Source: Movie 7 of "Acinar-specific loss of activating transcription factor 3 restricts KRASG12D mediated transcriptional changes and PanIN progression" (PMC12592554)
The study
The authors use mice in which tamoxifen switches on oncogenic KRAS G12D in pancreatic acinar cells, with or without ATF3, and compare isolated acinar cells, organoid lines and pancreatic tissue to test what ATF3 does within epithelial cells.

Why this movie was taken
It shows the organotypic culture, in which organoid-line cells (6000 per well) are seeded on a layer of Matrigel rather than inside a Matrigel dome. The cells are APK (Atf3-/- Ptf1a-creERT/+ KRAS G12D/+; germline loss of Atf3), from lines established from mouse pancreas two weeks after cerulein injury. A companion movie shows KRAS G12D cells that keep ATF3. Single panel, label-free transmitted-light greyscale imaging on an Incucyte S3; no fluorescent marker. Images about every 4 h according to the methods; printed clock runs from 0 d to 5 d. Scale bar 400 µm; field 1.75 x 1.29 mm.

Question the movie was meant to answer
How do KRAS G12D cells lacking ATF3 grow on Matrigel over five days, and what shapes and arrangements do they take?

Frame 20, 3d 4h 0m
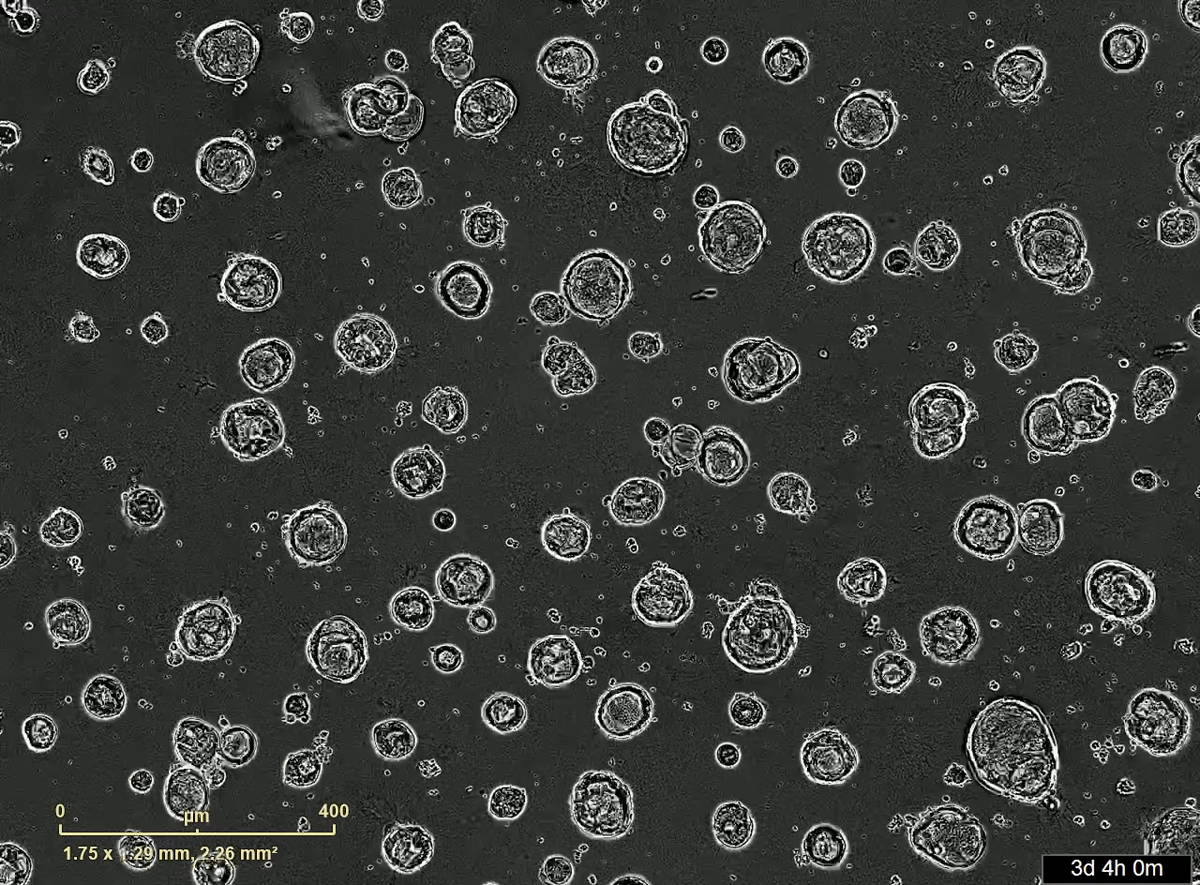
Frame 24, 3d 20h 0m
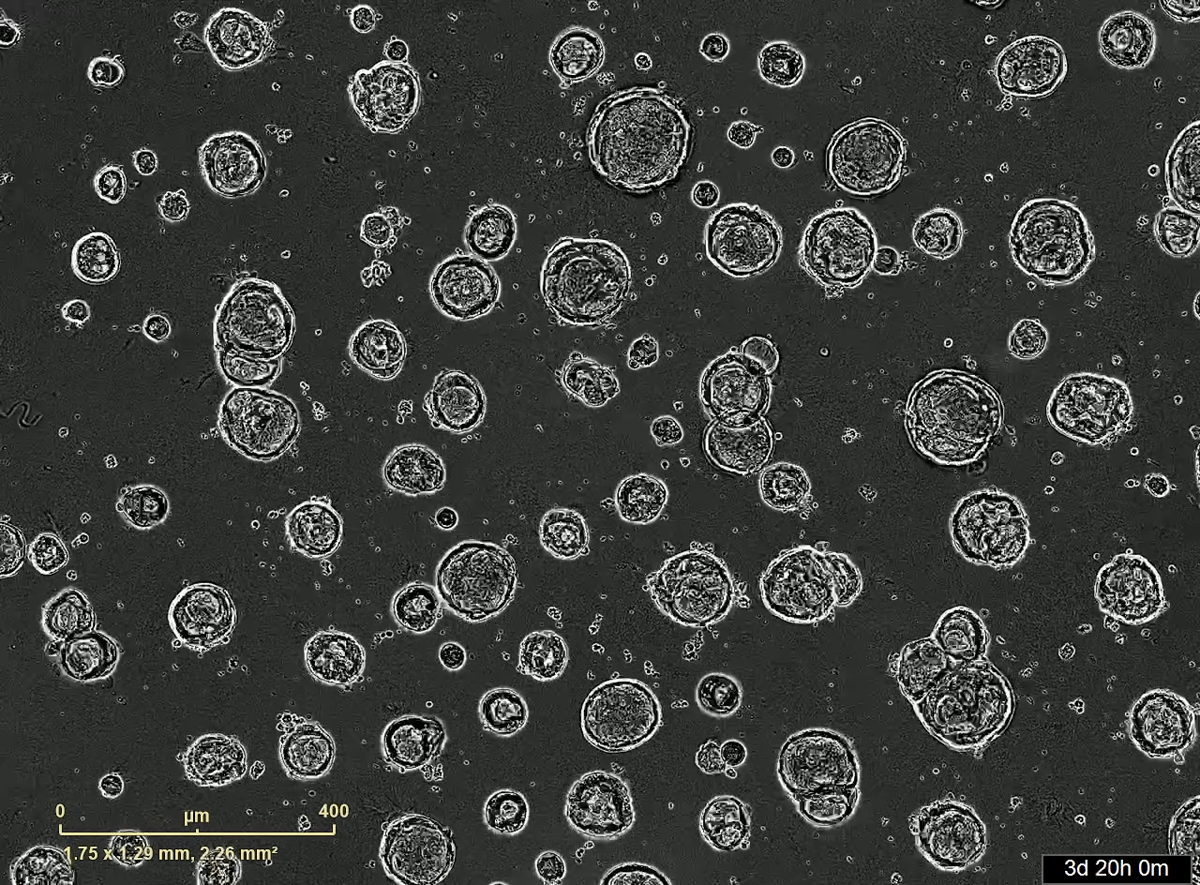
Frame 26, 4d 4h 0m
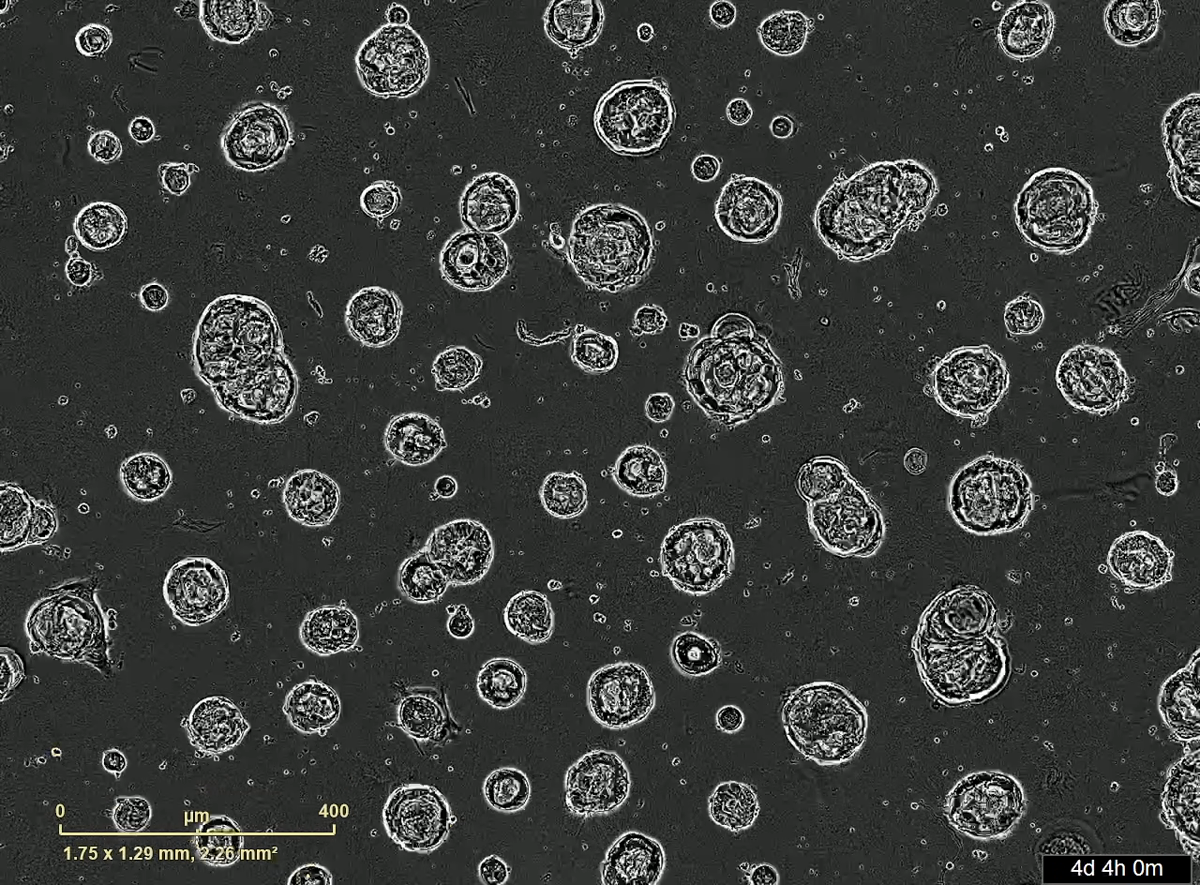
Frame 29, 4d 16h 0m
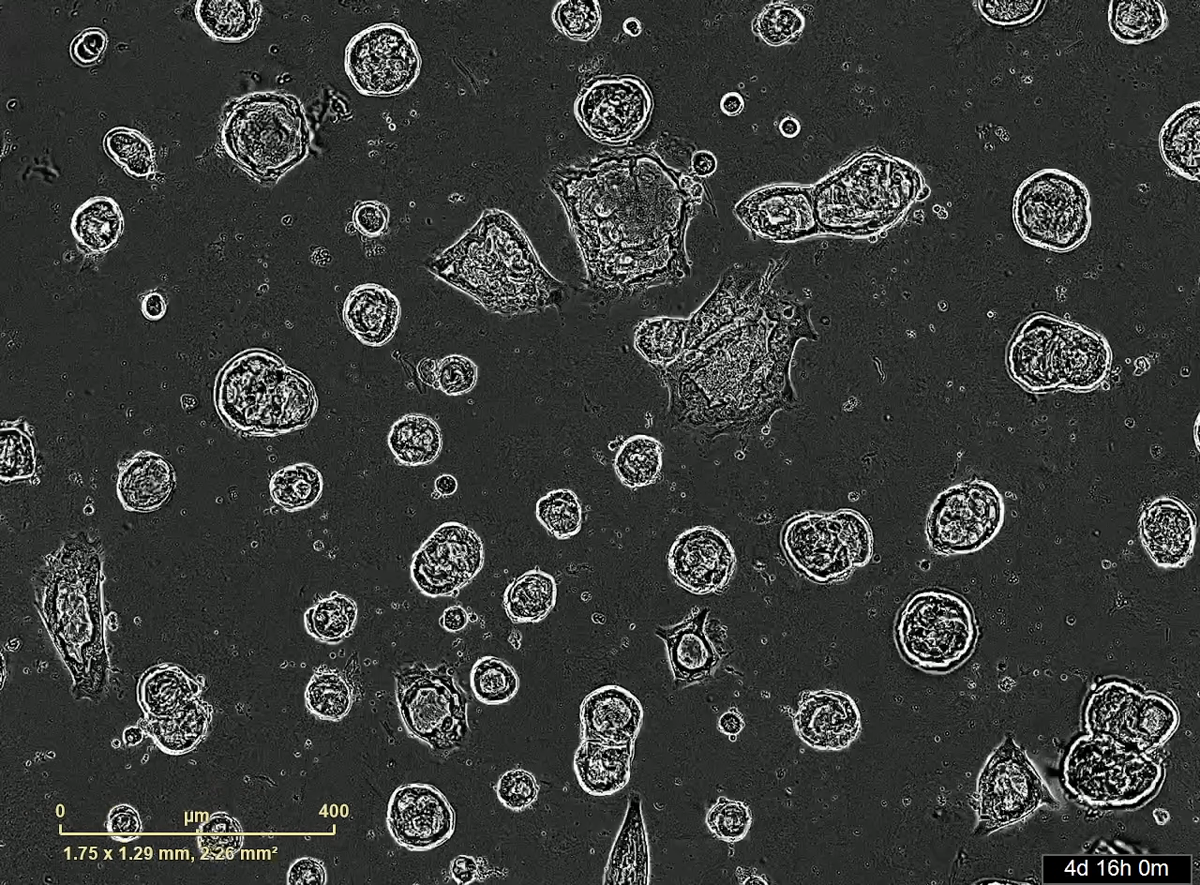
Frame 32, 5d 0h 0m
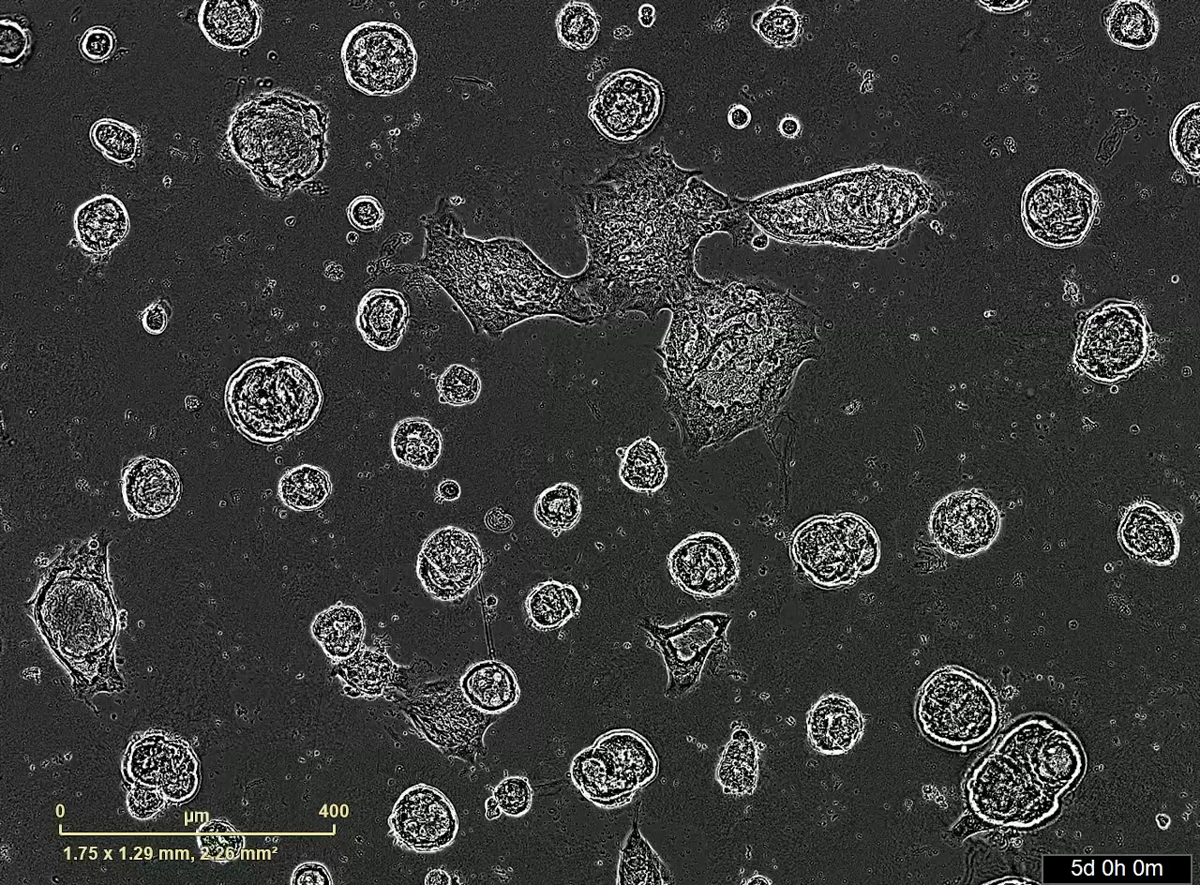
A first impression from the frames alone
Spreading starts late, in patches, and is not set by body size. Seen: three neighbours become polygonal sheets between 4d 8h and 4d 16h. A left-edge body and several much smaller bodies also grow corners, while many cysts of similar or larger size remain smooth. A simple size threshold therefore does not explain who switches. Established: losing cyst tension, meeting stiffer substrate, or partial EMT can each promote spreading. Inference: the choice could reflect local gel thinning, a local secreted or mechanical signal passed between neighbours, or heritable differences among founder cells. In an ATF3-null culture this rare switch could be an escape from the cyst state. At least one corner preceded the handling event, so handling cannot be the only trigger.

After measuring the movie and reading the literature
Some cell balls flatten late on the gel
In one field of KRAS-mutant pancreas cells lacking ATF3, about 8 of 83 cell balls flatten onto the gel after nearly four days, 6 of them first showing it after an unexplained jump of the image; cells that keep ATF3 flatten from the first day, and the paper already reports the difference.

Pancreatic cells with oncogenic KRAS but no ATF3 stay as balls on Matrigel for almost four days; then 8 of 83 in this one field flatten. Three central bodies become polygonal between frames 26 and 29 and join by frame 31, their outline growing from 59,600 to 157,500 um2. One left-edge body has a corner by frame 25.

The reader's first point, lateness, holds. The second, patches, does not: spreaders lie as far apart as randomly labelled bodies (329 vs 332 um, p=0.50). With eight events the test is weak, but a signal between neighbours is not needed. The third, that size does not decide, holds as a statement about thresholds: many equally large bodies stay round. Spreaders looked larger in frame 26 (p=0.019), but some had already spread or fused. Sizes taken earlier give AUC 0.67-0.69 with p=0.07-0.13, and unfused bodies alone p about 0.28. A moderate size bias remains unresolved.

The timing has one plain candidate. Between 4d 0h and 4d 4h this movie and its companion both jump, by 30 and 19 pixels, and large cysts shrink to 0.88 or 0.95 of their diameter depending on selection. Six of eight spreaders first show corners afterwards, within about 8 h. Two precede it, most shrunken cysts stay round, smaller jumps are followed by no spreading, and culture age fits nearly as well. I infer handling with a medium change; Methods passages do not say.

The companion gives the best context. ATF3-keeping cells flatten from about day 1 and cover nearly the whole field by day 4. Flattening is therefore usual in this culture and is delayed and limited here. Whether ATF3 or line variation sets the delay cannot be decided from one field each. Three of eight spreaders had fused or were fusing; others had not, and one fused pair rounded up.

The paper already reports limited 2D areas in the ATF3-null culture and marks this very trio in Fig. 5B. It does not discuss onset, size, arrangement or the jump. Outside it, smooth cyst-forming pancreatic spheres are known to resist attachment, and thick Matrigel reduces spreading in trophoblasts. Gel depth, founder differences and partial EMT cannot be tested in these label-free images. What is left is a small lead: disturbance may unlock otherwise stable cysts.

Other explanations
All of these need labels or measurements not in the movie.
1. Culture age alone (about 40%): late conversion reaching threshold at day 4. For: E and F start before the jump. Against: 6 of 8 start in about 8 h after it.
2. Local gel thinning or stiffer contact (about 40% as contributor). For: thick Matrigel reduces trophoblast spreading. Against: smooth bodies lie beside spreaders and there is no clustering. Needs gel depth.
3. Signal or pull between neighbours (about 15%). For: A, B, C spread together and meet; D elongates toward B. Against: clustering at chance, isolated E-I spread too.
4. Heritable founder difference or partial EMT (about 15%). Against: fusions mix founders; N- and E-cadherin blots show no significant genotype difference. Needs clonal labels and markers.
5. Size as a cut-off: rejected. Size as a moderate bias: unresolved.
6. Focus or registration artefact (<5% for the sheets): outlines advance and join over 5 frames. Focus change could explain part of the flat single cells seen from frame 26 and, less easily, cyst shrinkage confined to large cysts.

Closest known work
PMC12592554 (source, opened): same field, same 2D areas marked. Left as new: only onset timing, absence of clustering, and the link to the jump, from one field.
PMC10690954 (opened in part), nearest outside paper: pancreatic cancer spheres filmed attaching; smooth cyst-forming PK-8 spheres had not adhered at 60 h, mesenchymal lines spread early. Same: smooth cystic bodies resist spreading. Differs: human lines, plastic, between-line comparison, no ATF3.
PMC6016924 (opened in part): thicker Matrigel lowers trophoblast spreading. Differs: cell type, whole-well thickness.
PMC12442610 (opened in part): breast spheroid wetting, control spheroids spread on a delayed timescale. Differs: RAB5A-driven.
Searches found no paper on ATF3 loss and cyst-to-sheet timing.

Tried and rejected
Size bias from frame 26 alone: weakened when sizes before spreading and unfused bodies were used. Clustering under four definitions of spreader: no excess. Fusion as a rule: exceptions both ways. First loose segmentation redone. Count of flat single cells: 7.7-14.8 per free mm2 in frames 21-25 vs 15.6-23.4 in 26-31, but the detector boxes debris and values of 12.7-14.8 occur before the jump, so supportive at best. Candidate J was centred wrongly and left out. Textured area in the main movie falls 0.40 to 0.35 and mostly measures round bodies, so not used.

